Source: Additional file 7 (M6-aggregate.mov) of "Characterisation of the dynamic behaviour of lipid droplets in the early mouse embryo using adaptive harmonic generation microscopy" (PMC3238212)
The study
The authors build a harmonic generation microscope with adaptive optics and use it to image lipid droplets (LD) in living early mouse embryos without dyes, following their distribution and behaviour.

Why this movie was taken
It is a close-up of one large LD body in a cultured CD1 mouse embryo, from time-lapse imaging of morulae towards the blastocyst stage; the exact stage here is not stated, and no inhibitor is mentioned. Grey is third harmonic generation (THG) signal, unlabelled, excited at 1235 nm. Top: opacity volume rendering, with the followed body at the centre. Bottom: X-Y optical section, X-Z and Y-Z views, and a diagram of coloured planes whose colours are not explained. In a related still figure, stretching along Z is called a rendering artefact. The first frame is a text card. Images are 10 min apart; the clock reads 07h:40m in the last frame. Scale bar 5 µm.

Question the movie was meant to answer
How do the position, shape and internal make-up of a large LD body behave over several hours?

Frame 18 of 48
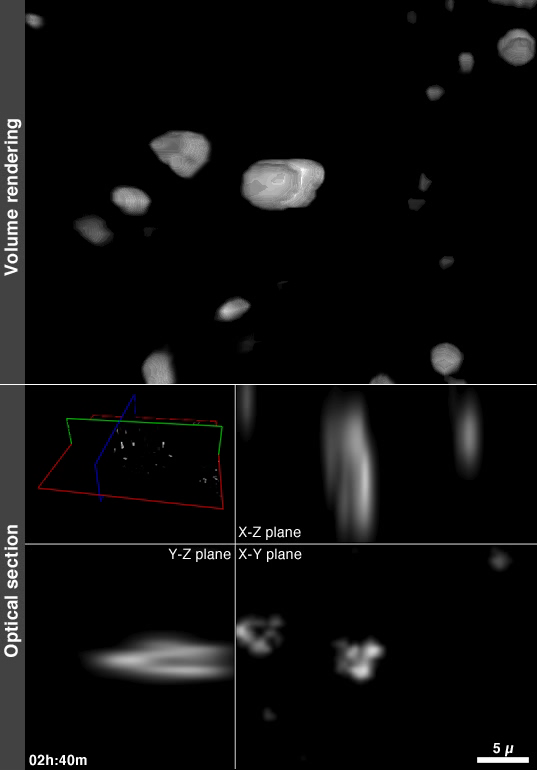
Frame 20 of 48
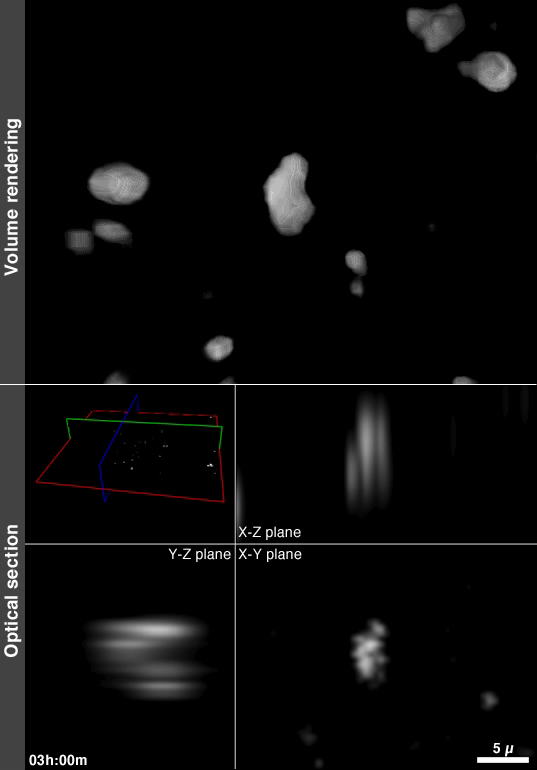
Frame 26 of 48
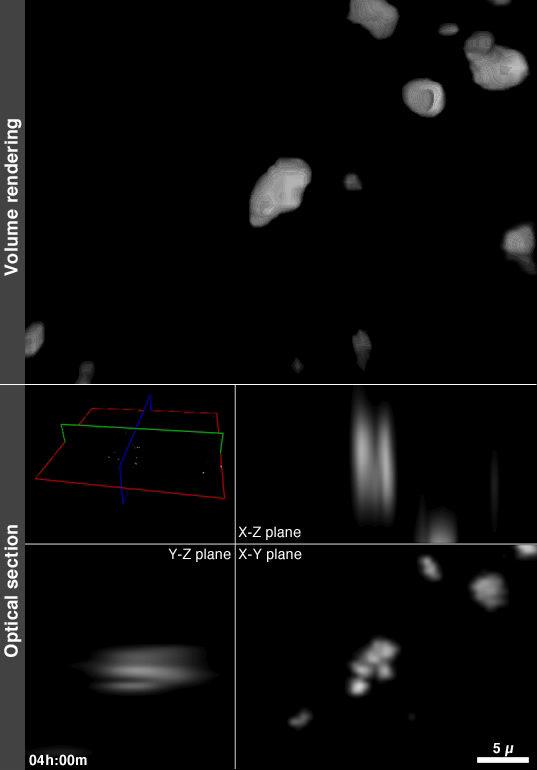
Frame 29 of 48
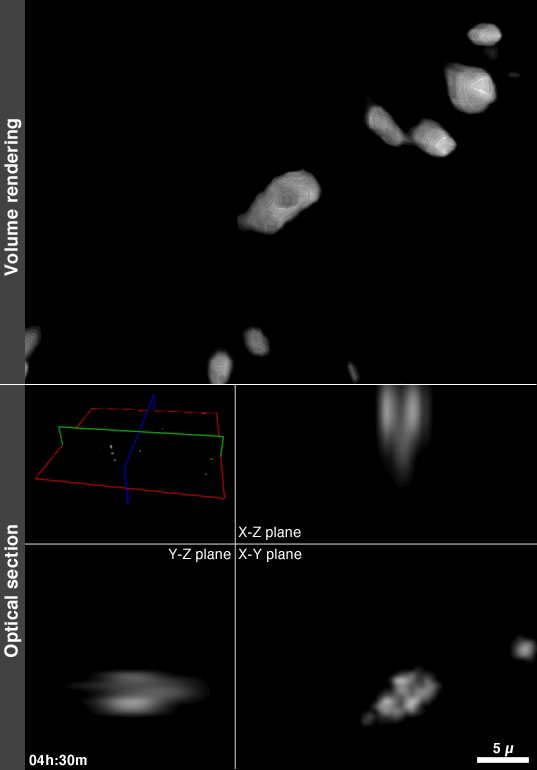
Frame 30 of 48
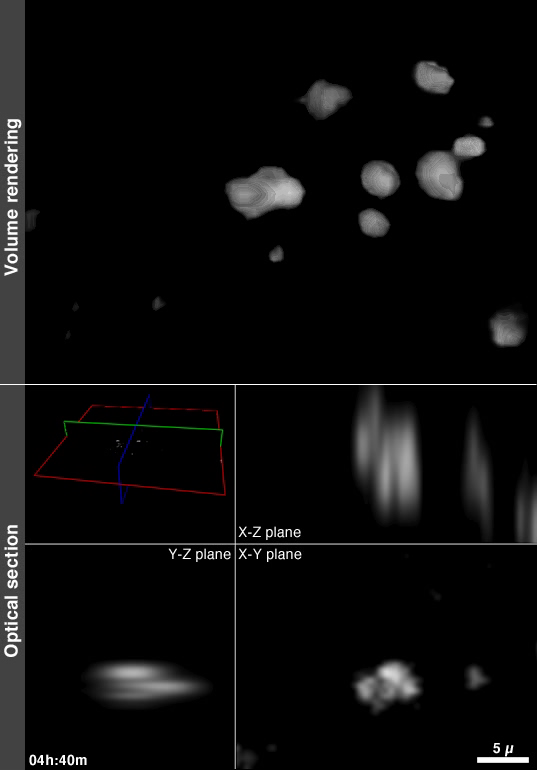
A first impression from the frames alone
Small material keeps appearing at the same end of the cluster, as if one pole were a site of droplet docking or release. Seen: at 3h10m the rendering shows a dim knob at one tip of the cluster; at 3h20m a small separate body lies beside that tip; at 3h30m a narrow arm extends there; at 4h00m a small body lies off the same end; at 4h10m a faint arm links a small body to the cluster. The opposite end shows no comparable arm in the frames compared. Earlier notes treated these as isolated possible shedding or docking events and did not point out the shared pole. Inference: one end may hold a less tightly bound or tethered droplet that detaches and rebinds, or a membrane or filament contact may sit there. Established knowledge: droplets in a cluster can adhere without fusing, so reversible membership at the surface is plausible. Ten-minute gaps mean the small body may not be the same object each time, and overlap in depth could imitate an arm.

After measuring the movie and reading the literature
No proven docking end on a droplet cluster
Small lipid bodies do appear near one end of one droplet cluster in a mouse embryo, but two of the five sightings are parts of the cluster itself and the optical section shows no preference for that end, so a docking or release site is not shown.

What cannot be tested comes first. The claim of a docking or release pole needs proof of contact, of object identity between frames, and of a bias holding in full 3D. Ten-minute gaps, 1-3 µm axial steps and the lack of raw stacks rule out the first two; the third gives conflicting answers in the two views.

Seen: in one cluster of one embryo, all five cited sightings are present in the rendering. Two of five, the knob at 3h10m and the arm at 3h30m, are parts of the cluster: 83-100% of tip pixels fall within its outline in the optical section, against 8-10% for the arm at 4h10m. The other three have no counterpart in the section. For two of those, at 3h20m and 4h10m, the X-Z view has a deeper separate streak beside the cluster, though the match is by x position only.

The opposite end is not bare. The section shows a small body there in four frames and a dim bump touching that tip at 4h30m. From 3h10m to 6h50m, satellites at the claimed and opposite poles number 3:4 within 3 µm and 10:11 within 5 µm in the section.

Several measurements go the other way. The rendering favours the claimed pole: 6:2 within 3 µm, 6:0 at a stricter threshold and 14:2 within 5 µm. Treating frames as independent gives p 0.01-0.29; blocking three frames gives 0.06-0.25. More distant bodies are also commoner on that side (35:23), which may explain part of the bias. The views correspond poorly for small bodies: 15 of 57 small rendered bodies match the section, 26 of 77 section bodies match the rendering, and none of the four opposite-end bodies is rendered. Absence from one view therefore does not prove a different depth, and I no longer claim it does.

The best-supported account, inferred, is ordinary: cluster components protrude as they jostle, and separate neighbours pass nearby. At 233 nm/min a droplet covers about 2.3 µm per frame, and 18 of 57 other large rendered bodies have a small neighbour within 3 µm. The cause of the rendered bias is untested, and so is any tether or filament.

The paper reports collision, aggregation and jostling, and Figure 4C shows a body joining a cluster; Additional file 8 shows small neighbours in dye-stained samples. It reports no pole. Reversible clustering is known in stimulated HEK293 cells (PMC3692517). Nothing new is established; exchange of droplets at the ends remains a weak possibility from one contact in one cluster.

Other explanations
1. Docking/release pole: about 7%. For: the rendered bias above. Against: 2 of 5 sightings are cluster components; XY 3:4; a bump touches the opposite tip at f29. Needed tests, not possible here: identity, contact, membrane or cytoskeletal marker.
2. Unpolarised shedding, capture or rebinding: about 18%. For: bodies near both ends in XY; the f29 bump follows bodies at about 3 µm in f27-28. Against: one possible contact event, identity untracked; plain capture is already reported.
3. Display effect alone (tilt, threshold, opacity blending): about 5%. For: poor small-body correspondence (15/57, 26/77). Against: XZ and XY also show small bodies near the cluster.

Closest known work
Nearest: PMC3238212 (source, opened): droplets join clusters and jostle in the same embryos; same behaviour, no pole. PMC3692517 (opened, passages): Plin1-coated clusters in HEK293 cells break into smaller clusters and single droplets after isoproterenol; same idea of reversible membership, but stimulated, another cell type, no pole in the passages read. PMC4920167 (opened, passages): CARS counts of droplet aggregates in mouse oocytes and embryos, dispersal on pyruvate starvation; stage statistics. PMC3764060 (abstract only): AUP1 ubiquitination promotes clustering. Left as new: nothing established.

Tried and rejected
Pole counts over 48 combinations of view, threshold, radius and period, uncorrected: bias only in the rendering. Sign-flip tests by frame and 3-frame block (a check failed on a code error). Repeated frames: none. Scale fit 1.1-1.2. My earlier claim that missing XY matches prove different depth was dropped after the registration check. The XZ panel behaves mostly like a slice though captioned a projection, and some streaks also lie at the x position of XY bodies at other y (f27, x 18.5-19.7 µm), so its link to rendered bodies is uncertain.

